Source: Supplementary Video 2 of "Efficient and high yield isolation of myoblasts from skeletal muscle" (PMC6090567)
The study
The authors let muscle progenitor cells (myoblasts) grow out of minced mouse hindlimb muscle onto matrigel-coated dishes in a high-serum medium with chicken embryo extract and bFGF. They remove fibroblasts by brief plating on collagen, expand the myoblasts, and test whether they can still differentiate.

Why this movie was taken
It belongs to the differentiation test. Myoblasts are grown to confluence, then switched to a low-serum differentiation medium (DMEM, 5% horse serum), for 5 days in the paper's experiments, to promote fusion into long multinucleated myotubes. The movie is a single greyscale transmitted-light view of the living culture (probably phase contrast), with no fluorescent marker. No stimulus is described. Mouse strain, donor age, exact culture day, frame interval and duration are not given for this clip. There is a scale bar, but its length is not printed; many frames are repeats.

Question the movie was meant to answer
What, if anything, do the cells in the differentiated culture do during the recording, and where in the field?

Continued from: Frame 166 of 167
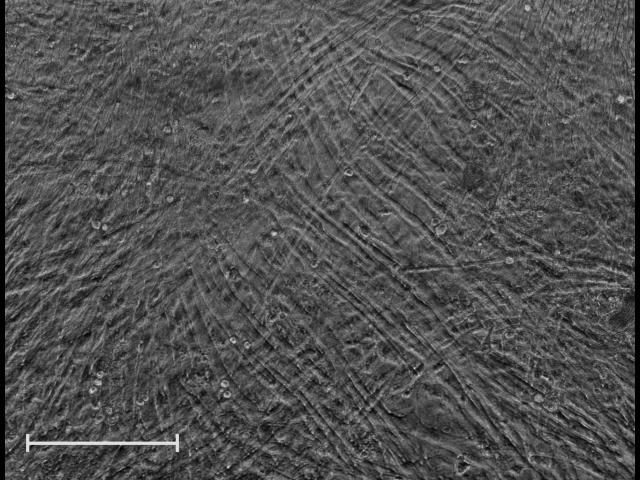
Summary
In low-serum medium, myoblasts are known to leave the cell cycle, align, fuse and assemble sarcomeres; calcium released from the sarcoplasmic reticulum then lets myosin pull on actin. Here, long parallel fibres resembling myotubes cross in bundles beside finer aligned cells. Nuclei and striations are unresolved, so fusion is inferred from shape, but function can be judged from movement.

The sheet twitched about eight times, at frames 13, 31–37, 55, 73, 85–91, 103–109, 127 and 145–151, and returned close to the same resting position between them. The strongest contractions moved about two thirds of the field, by less than a hundredth of the scale bar. In most cycles the narrow end of the fan was drawn toward its spreading end, while the two ends of the long diagonal bundle approached each other by up to about 0.4% of its measured length. The finer cells on the left, with the lower central bundles, moved along with the fan or one image before it. The lower-right end of the diagonal bundle was often last to relax. The upper-right fibres stayed still throughout.

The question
The differentiated culture contracts spontaneously and repeatedly. The activity covers the fan, the finer cells on the left, the lower central bundles and the long diagonal bundle down to the lower right; the upper right is inactive and the long transverse fibre hardly moves. The best evidence is the full out-and-back movement at frames 50–55–61 and 67–73–79, the opposite motion of the two ends of the diagonal bundle, and the stillness of the upper right, which excludes dish drift. Twitches came every 12–24 frames, roughly regularly. Elapsed time is unknown, and a new image appears only about every sixth frame, so each cycle is sampled about three times. The true rate could be faster than it looks. Calcium and voltage were not recorded, so the trigger is inferred. At least some of these myotubes were functional; the still ones are not shown to be unable to contract.

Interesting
First, two groups of fibres contract partly out of step. The left-hand group and lower central bundles lead at frames 31, 85 and 145, and the diagonal bundle peaks one image later. In other mouse myotube cultures, spikes start at varying sites and cross the sheet at about 0.6–1.1 m/s (PMC6190753), probably too fast to account for a whole-image lag. Separate pacemakers loosely coupled by stretch or current are an alternative. Confidence in the order is good, in the cause low. Fast calcium imaging across both groups, with a gap-junction blocker or a cut between them, would test it.

Second, the finer cells on the left move before and sometimes farther than the fan, so they are probably not passengers. Some may be thin myotubes, or may be pulled by fibres outside the field. Confidence is moderate. Staining for myosin heavy chain and α-actinin after recording would decide.

Third, the upper-right fibres look as long and aligned as the active ones but never move. They may be immature, unexcited or more firmly anchored; alignment is a poor guide to activity. Electrical stimulation with a calcium dye would separate these. Tetrodotoxin or nifedipine would show whether sodium or L-type calcium channels drive the rhythm.

Fourth, the sheet recovers its resting position after each twitch, but a few round bodies creep by a tiny amount over the movie, such as the pair down the fan, which ends slightly nearer the narrow end. They are probably loosely attached bodies being shuffled by the beating. Confidence is low, as the offset is small.

